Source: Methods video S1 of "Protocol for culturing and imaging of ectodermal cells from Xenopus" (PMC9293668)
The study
The authors describe how to dissect the animal cap (future epidermis) from Xenopus laevis blastulae, dissociate it, culture the cells on fibronectin in half-strength L-15 medium, and image their cell biology with fluorescent markers.

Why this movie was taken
It is the live-cell example for the lysosome section. Embryos were injected at the 2-4 cell stage with marker DNA (20 pg per blastomere); cap cells were plated for 12-18 h before filming. No drug or Wnt treatment is mentioned for it. Two panels, both red: left, labelled LAMP 1 (LAMP1-RFP, lysosomal membrane protein); right, labelled CD63 (CD63-RFP, marker of multivesicular bodies and lysosomes). The caption names only LAMP1; the right panel is identified from its label and the text. The panels show different fields. The general method is a 63x objective at 20°C, one frame per 30 s for 20 min or more; the exact timing of this clip is not stated. Scale bar 10 µm according to the caption, but none is visible in the frames checked.

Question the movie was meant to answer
What do the compartments carrying each marker look like in living cap cells, and how do they behave over time, if they change at all?

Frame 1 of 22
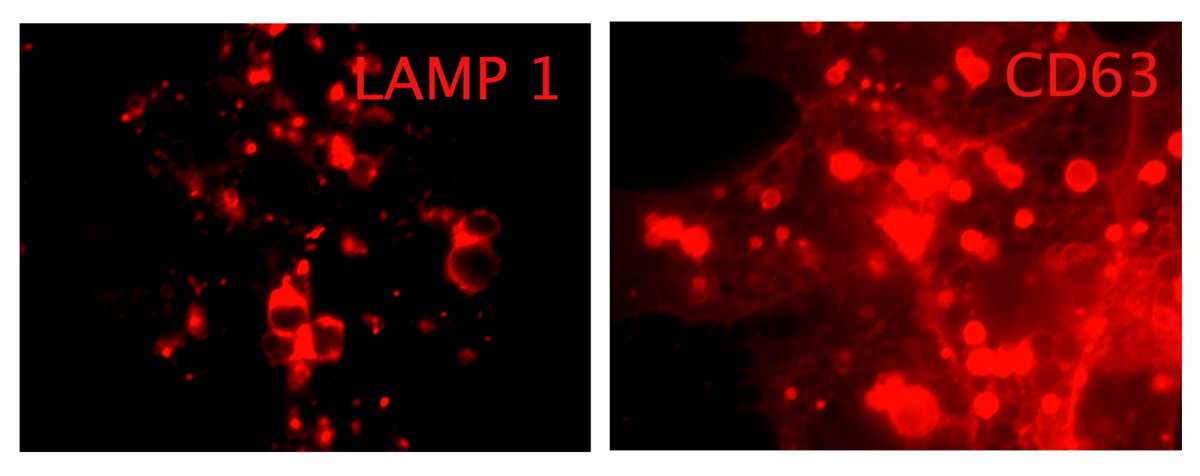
Cultured animal cap cells, future epidermis still living on maternal yolk, are sorting membrane and cargo through their late endocytic pathway. Endosomes normally bud vesicles inward to become multivesicular bodies, then fuse with lysosomes, where acid hydrolases digest the contents. LAMP1, a heavily glycosylated protein, sits mainly in the lysosome's limiting membrane, whereas the tetraspanin CD63 also enters intraluminal vesicles and can cycle to the plasma membrane. The movie asks what compartments each reporter marks in untreated cells, and whether they move, fuse or change.

At this moment the LAMP1 compartments vary widely: many small puncta lie among a few large vacuoles, some pressed together, whose bright rims and dark lumens fit a limiting-membrane protein. CD63 bodies are mostly rounder and look filled, singly or in clusters, as expected if the marker is on internal vesicles, though saturated or out-of-focus signal could also hide a hollow centre. CD63 also gives a cytoplasmic haze and lines along apparent cell margins, probably from biosynthetic and surface pools or overexpression. Round unlabelled gaps in that haze are probably yolk platelets or lipid droplets. The two markers are in different fields, so their overlap cannot be judged, and one frame cannot tell touching vesicles from fusing ones.

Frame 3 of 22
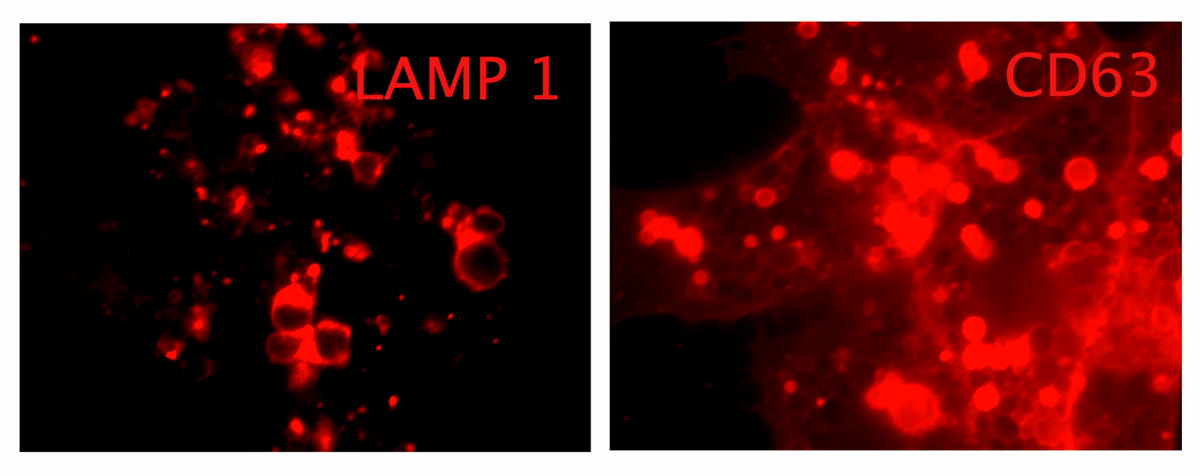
The cells are moving their small late endocytic compartments about while the large ones stay almost put. Between the big LAMP1 vacuoles, puncta have shifted, turned or changed focus enough that many cannot be matched one to one, whereas the vacuoles keep their dark lumens and neighbours and drift only slightly. That contrast fits small lysosomes carried along microtubules by dynein and kinesin, as in other cells, with large vacuoles held back by drag and crowding, though cytoplasmic flow could also contribute.

At the top of the central LAMP1 cluster, a knob that was joined to the bright mass is now a separate round body. This could be fission, which recycles lysosomal membrane, or a touching vesicle moving away; no intermediate is shown.

CD63 bodies have mostly kept their places and clustering, with a few small displacements. Some show a dimmer centre, so they are not all uniformly filled. No fusion is evident.

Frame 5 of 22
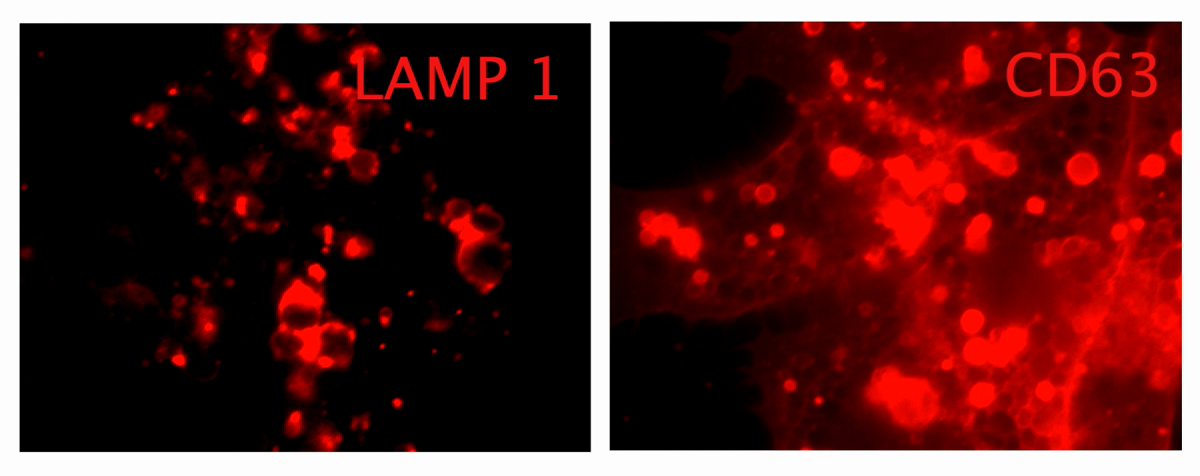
The cells are still shuffling small lysosomes around large vacuoles that remain separate compartments. The three central LAMP1 vacuoles stay pressed together with dark lumens and intact boundaries, so contact has not led to visible fusion. In other cells, fusion requires tethering by HOPS and SNARE pairing, not just proximity (PMC8186482).

Bright LAMP1 spots have appeared on or beside the vacuole rims, most clearly under the lower right one. These could be small lysosomes docking, local membrane-rich domains, or vesicles entering focus. The small bead that had separated from the bright cap can no longer be resolved; it may have rejoined the cap or slipped behind it, so its separation was brief and fission remains unproven. At the upper end of the right-hand vacuole chain, gathered puncta now look like one round compartment with a dim centre, either swelling or coming into focus.

Among CD63 compartments, a row of touching bodies has bent and an elongated pair has turned, which suggests local jostling or short-range motor pulls. The row and its neighbours also shift together by about a quarter of a body diameter, which fits cytoplasmic flow or cell movement.

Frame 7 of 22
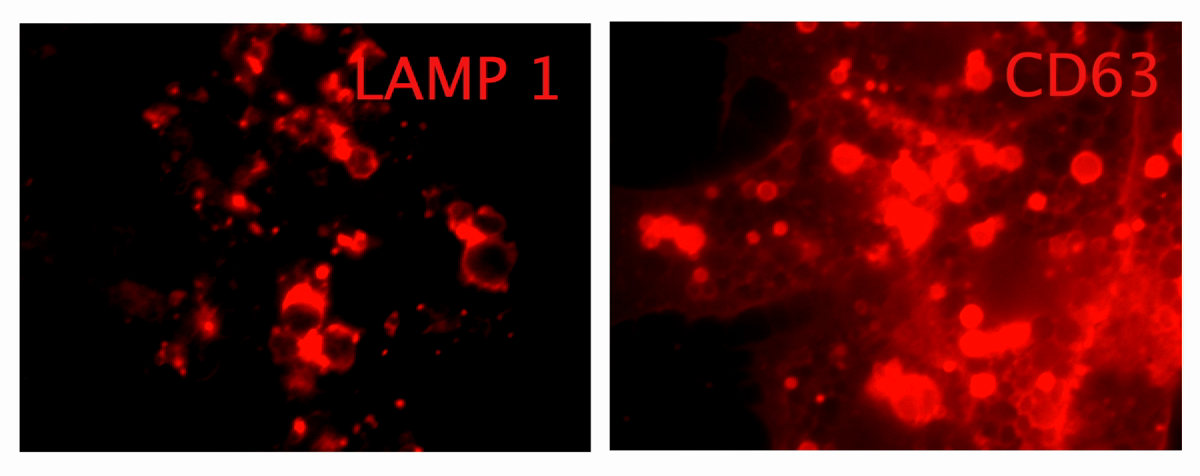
The cells are deforming and repacking their late endocytic compartments without carrying the large ones far. In the curved CD63 group, the notch that held a small hollow vesicle has filled, leaving a smoother, straighter rod. The members may have fused or simply pressed together; saturated signal hides any membranes between them. The elongated CD63 pair has become a rounder body with a tapered extension, which could be a motor-drawn tubule or the second body turning out of focus.

Above the central vacuoles, two LAMP1 bodies that had lain apart now touch, probably brought together by transport. The largest LAMP1 vacuole has an angular outline where bright spots sit on its rim, but its dark lumen stays round, so attached vesicles or membrane patches probably shape the corners. The three central vacuoles still have not visibly fused.

At the upper left cell edge, a thin CD63-labelled strand now reaches down from the lamella across the mouth of the dark gap toward the left-hand lobe. The cell is probably extending a protrusion that carries surface CD63.

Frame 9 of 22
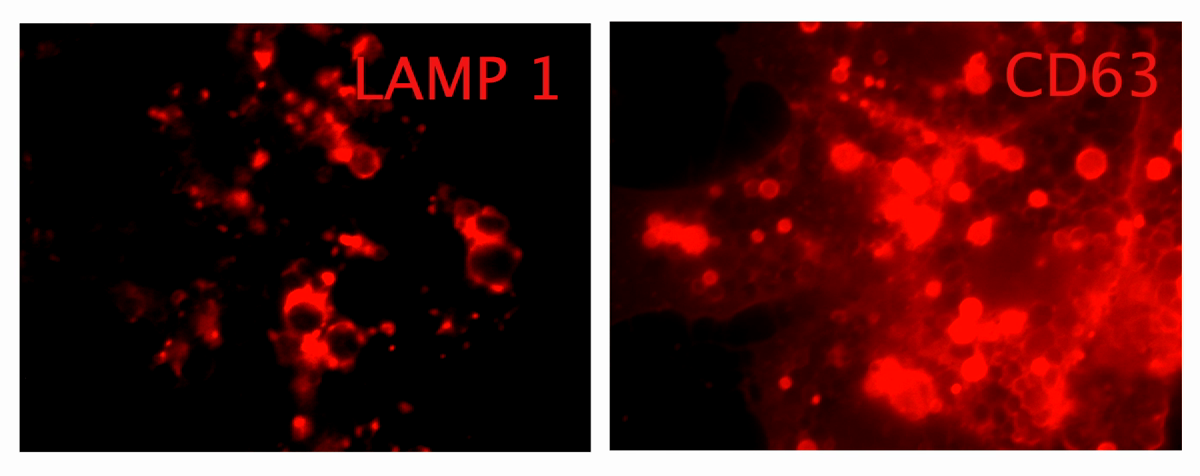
The cells are still moving individual late endocytic compartments over short distances, and some apparent unions are proving temporary. The CD63 rod again has a narrow, dimmer waist between two swollen ends, so its smooth outline in the last note was probably tight packing or overlap rather than complete fusion, although a fused compartment could also constrict. The rod and the bodies around it are drifting together, and the round CD63 body below follows slightly faster, with a tapered tip on the side facing the rod. A small body beside it has gone the other way by about one diameter of its round neighbour. Moving against shared drift is hard to explain by flow alone and fits a motor pull. The other tapered CD63 body keeps its point, making a brief focus effect less likely there.

From the rim of the lower right central LAMP1 vacuole, two beads now form a string reaching the small compartment beside it. This could be a beaded tubule or small lysosomes queued between the two. The upper central vacuole shows a more complete rim around its dark lumen, and the large vacuoles remain distinct.

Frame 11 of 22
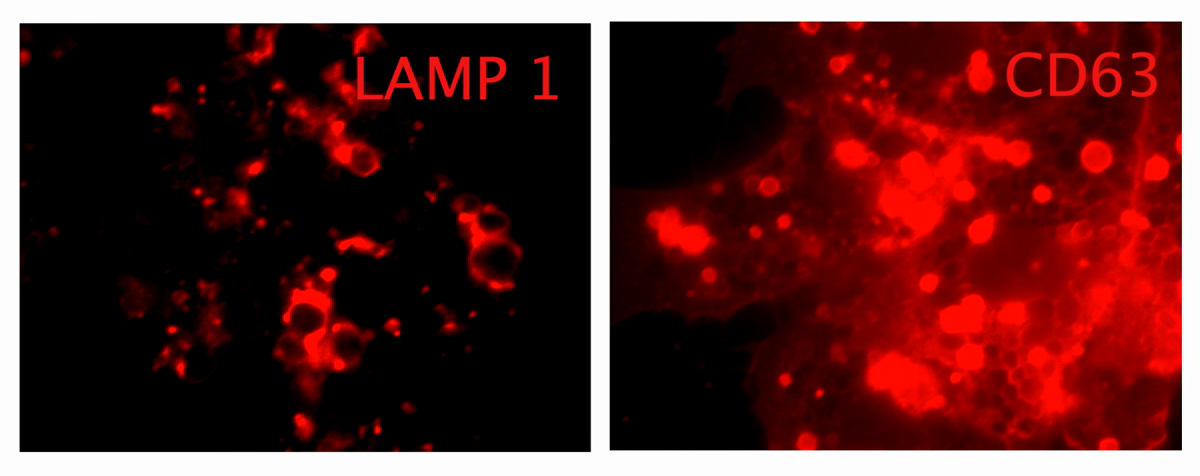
The cells have now separated the CD63 rod into two bodies: its right end stands alone across a gap filled only with cytoplasmic haze, while the waist material lies with the left end and the round body above it in a heart-shaped group. The sequence of smooth rod, narrow waist and gap fits vesicles that were packed together and then pulled apart, probably by opposing motor pulls. Fission of a truly fused compartment would look similar, because saturated signal hides internal membranes.

The round CD63 body below has largely lost its point toward the rod, so that extension was transient: a retracted tubule, or a small neighbour that moved away or out of focus. The tapered body above keeps its point.

Among LAMP1 compartments, the bodies that came together above the central vacuoles have lengthened into a continuous arched strand, either a lysosomal tubule or closely aligned vesicles. The bead string beside the lower right vacuole has broken: its beads form one knob on the rim, and the small compartment is separate, now touching a bead that had lain free below it. The large vacuoles keep their dark lumens and remain distinct.

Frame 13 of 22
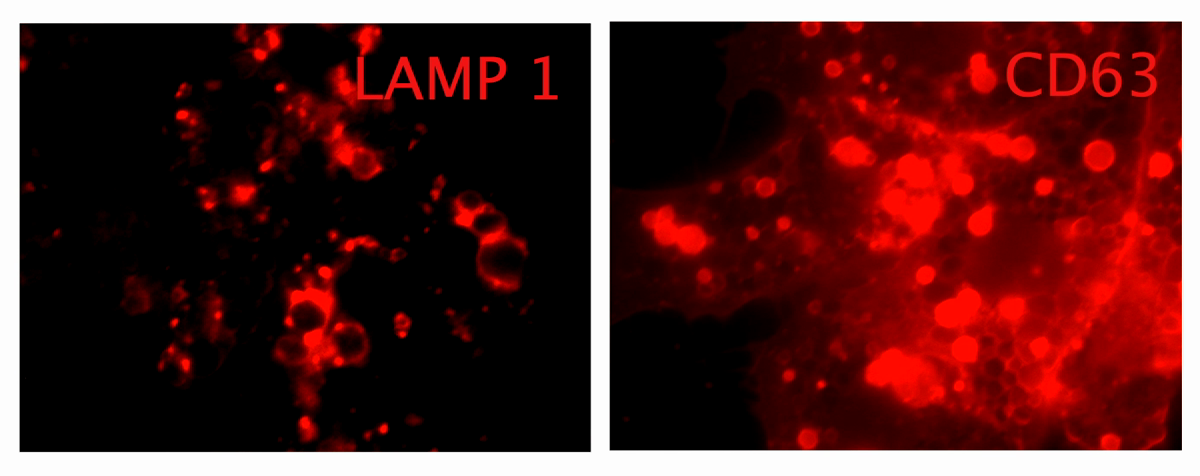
The cells are keeping the separated CD63 bodies apart while repacking those still in contact. The gap to the former right end of the rod persists, so that separation was not a momentary focus effect. The heart-shaped group has become an oblique pair of rounded lobes, and the waist material no longer forms a shelf beneath the upper body. It was probably absorbed into a neighbour or moved behind it; saturation hides any fusion. The tapered body still keeps its point, which suggests a stable tubule or attached vesicle rather than a brief motor pull.

Among LAMP1 compartments, the arched strand now appears as a row of beads. It was therefore probably aligned vesicles, although a tubule could have fragmented. The knob on the lower right central vacuole is gone and the rim there is smooth. The small lysosomes that formed it may have fused into the rim, but they could also have flattened against it or left focus. The third compartment of the right-hand chain, previously a faint ring, shows a clearer dark lumen, from swelling or better focus. The central vacuoles still have separate lumens.

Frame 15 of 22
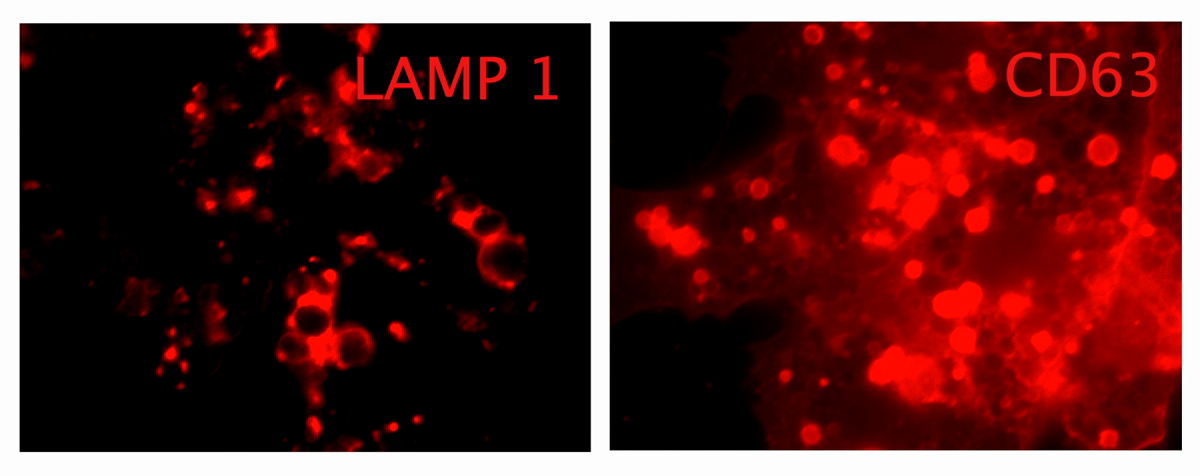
The cells are regrouping their small LAMP1 lysosomes while the large vacuoles stay separate. Above the central vacuoles, the arched row has broken into a short cluster and a distinct trailing group. This supports aligned vesicles moving apart, although a tubule breaking up could look the same. To its lower right, a small hollow compartment with an attached bead has become a compact, filled-looking oval. They may have fused, but rotation or defocus could also hide the lumen. Above the bright cap of the upper central vacuole, a faint hollow profile now shows, so some of the bright material was probably crowded vesicles that are rearranging.

The dense CD63 cluster now resolves into several round bodies, showing that its members had not all fused. Bodies in the left-hand lobe have shifted slightly outward together, while those around the split rod keep moving inward from the lower cell margin. Thin CD63-labelled strands trail from that margin, like the retraction fibres left when other cells pull in an edge. The cell is therefore probably extending one side and drawing in another, which carries compartments along without separate motor pulls.

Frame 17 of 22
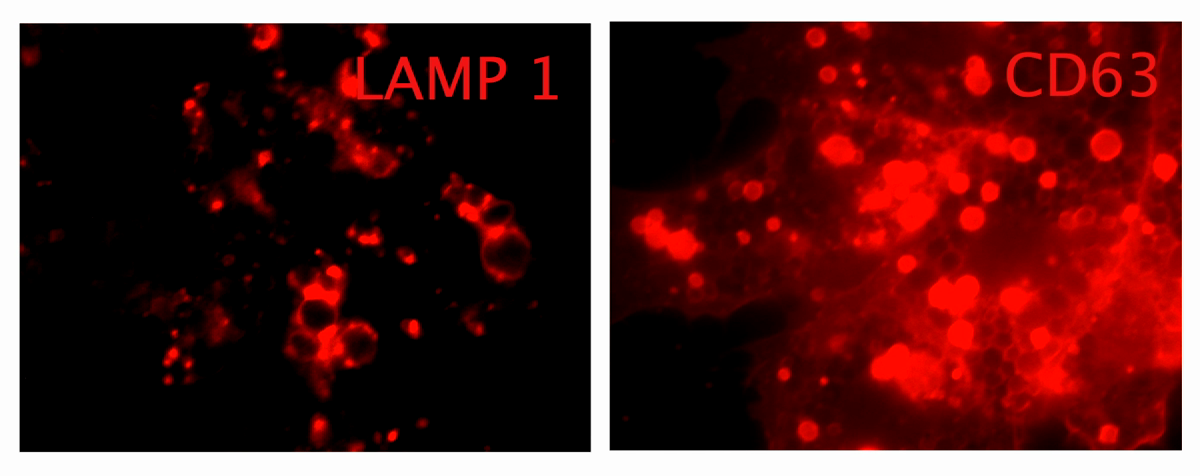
The cells are still pulling apart and regathering small late endocytic compartments, and two apparent unions now look like attachments. The tapered CD63 body has become round, and a separate round body lies just beyond where its point was. Since it began as an elongated pair, the point was probably a partner vesicle seen edge-on or partly out of focus, though a tubule that swelled and pinched off is possible.

Among LAMP1 compartments, the filled oval beside the central vacuoles now shows a bright spot against a dimmer part, which weakens the earlier suggestion of fusion. The trailing group has shortened into one compact body, either by clustering or by fusing. Small lysosomes have drawn closer to the upper end of the right-hand vacuole chain, and the lower right central vacuole has a more beaded rim, consistent with docking or membrane patches. The large lumens remain separate.

Faint CD63 signal extends farther at the left cell margins, probably from spreading lamellae, though focus could contribute.

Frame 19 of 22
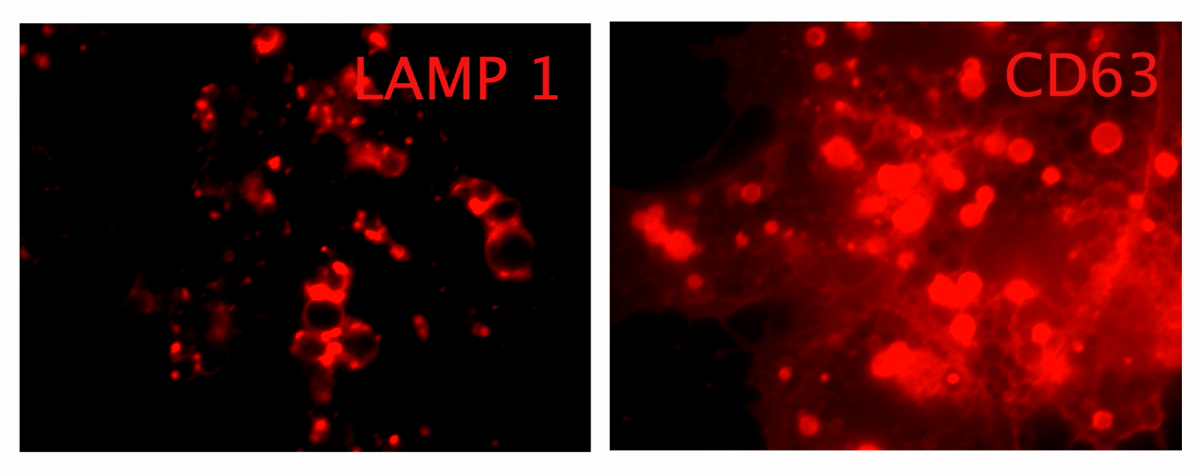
The cells are bringing back together small late endocytic compartments that had recently separated, so these contacts look reversible. The CD63 body that lost its taper now touches the round body beyond it again, making a dumbbell with a narrow waist. This strengthens the reading of the earlier point as a partner vesicle, perhaps still tethered or sharing a microtubule track.

Among LAMP1 compartments, the compact trailing body has closed the gap to the short cluster, moving against a slight drift of the surrounding vacuoles. Directed transport is therefore likelier than bulk flow. The oval beside the central vacuoles now resolves into two stacked lobes, further weakening fusion there.

At the upper end of the right-hand chain, small lysosomes have flattened into a smoother arch, either by packing or by membrane merger. The lower right central vacuole comes to a point where a bright bead sits on its rim, but its lumen is clear and dark. The other large lumens also remain separate.

At the lower CD63 cell margin, thin strands still trail behind the edge, fitting continued retraction there.

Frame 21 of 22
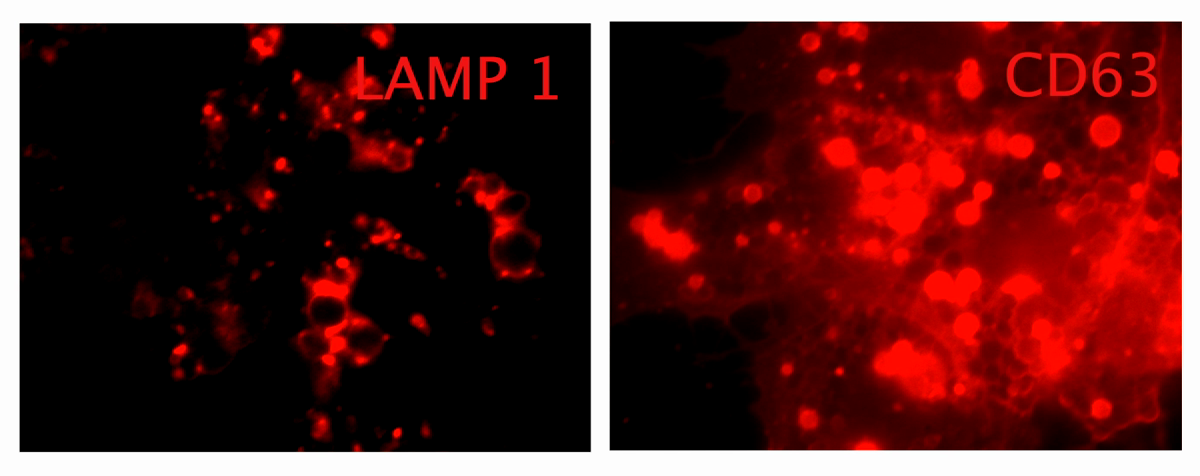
The cells are loosening several small-lysosome clusters again, which favours reversible clustering over fusion. The compact trailing LAMP1 body has spread into a dimmer row of small beads, so its earlier shortening was probably several vesicles gathering, although a fused compartment breaking up would look similar. At the upper end of the right-hand chain, a bright body has become two lobes beside small hollow profiles, so the smooth arch there was probably packing too. The two-lobed oval is now one body with a tapered tail, from rotation, overlap or a motor pull. All the large LAMP1 lumens remain dark and separate.

The CD63 dumbbell has narrowed at its waist, with its bodies barely touching, and the dense cluster again shows individual round members. The two parts of the former rod now lie farther apart than when they split.

The cell is also closing the dark gap at its upper left edge: the lamella and its strand now cover much of it, while the lower margin has drawn in. Over the sampled frames, these untreated cells repeatedly regroup their late endocytic compartments while changing shape, with no clear fusion.

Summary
Cultured animal cap cells sort cargo through multivesicular bodies and lysosomes. In other cells, dynein and kinesin move these organelles along microtubules, while tethers and SNAREs control fusion. The file shows each image twice, so its 22 frames hold 11 time points; at the general 30 s interval they would span about 5 min.

At frame 1, the cells held LAMP1 puncta among large, dark-lumened vacuoles, and rounder, mostly filled CD63 bodies. The small compartments moved, separated and regrouped, probably by motor pulls plus flow. The large vacuoles drifted together by nearly one vacuole diameter through frame 21 with separate lumens; the largest kept its diameter within about 4%, so it neither swelled nor merged.

A CD63 rod looked continuous at frame 7 and was split by frame 11, its parts then moving farther apart. Two LAMP1 bodies met at frame 7, formed a strand at frame 11 that proved beaded by frames 13–15, gathered by frame 17 and loosened by frame 21. The CD63-expressing cell also changed shape: a strand and lamella closed over much of an edge gap (frames 7–21), while the lower margin drew in, trailing thin strands (frames 13–21) and carrying nearby bodies inward by up to about three body diameters from frame 1. The cells thus rearranged these compartments without clear fusion or a lasting change in type.

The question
The movie answers partly. Its morphology is clear at frame 1 and persists at frames 11 and 21: LAMP1 marks small puncta and the rims of large vacuoles, while CD63 marks round, often clustered bodies, plus haze and cell margins, matching RFP-CD63 at the plasma membrane and endosomes of animal cap cells in other work (PMC7704260). Behaviour is dynamic but local: small compartments regroup, contacts often reverse (frames 7–11 and 17–21), and large vacuoles drift without visibly fusing with one another. Part of the motion belongs to the whole cell rather than to each organelle.

Saturation and focus hide internal membranes, so filled CD63 bodies cannot be proven multivesicular and brief fusion or fission could be missed. The best candidate is a bead string beside a central LAMP1 vacuole at frame 9, a knob on its rim at frame 11 and a smooth rim at frame 13. Separate fields prevent any test of overlap. Without stated timing or a visible scale bar, absolute speeds and sizes remain unknown.

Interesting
1. Large LAMP1 vacuoles stay pressed together without merging (frames 1–21). Fusion may be limited by tethering or SNARE availability, or the vacuoles may be enlarged by reporter expression. Persistence is well supported; the cause is a guess. Compare endogenous LAMP1 staining at low reporter dose, and test mixing of two dextran loads with and without HOPS depletion.

2. Small compartments part and meet again, as in the former tapered CD63 pair (frames 17–21), and one small CD63 body jumps against the drift of its neighbours (frames 7–9). They may share tethers or ride microtubule tracks. Confidence is moderate for reversible contact and independent movement, low for mechanism. Use fast confocal volumes with labelled microtubules, nocodazole, and photoactivated cargo to detect content exchange.

3. CD63 haze outlines a honeycomb of unlabelled round bodies, prominent at frames 11–21. Yolk platelets or lipid droplets probably exclude cytoplasmic signal, although CD63 in their membranes could mean yolk is entering lysosomal degradation. Confidence in the pattern is high, in identity low. Stain for yolk protein and neutral lipid, with endogenous CD63 and an acidity probe.

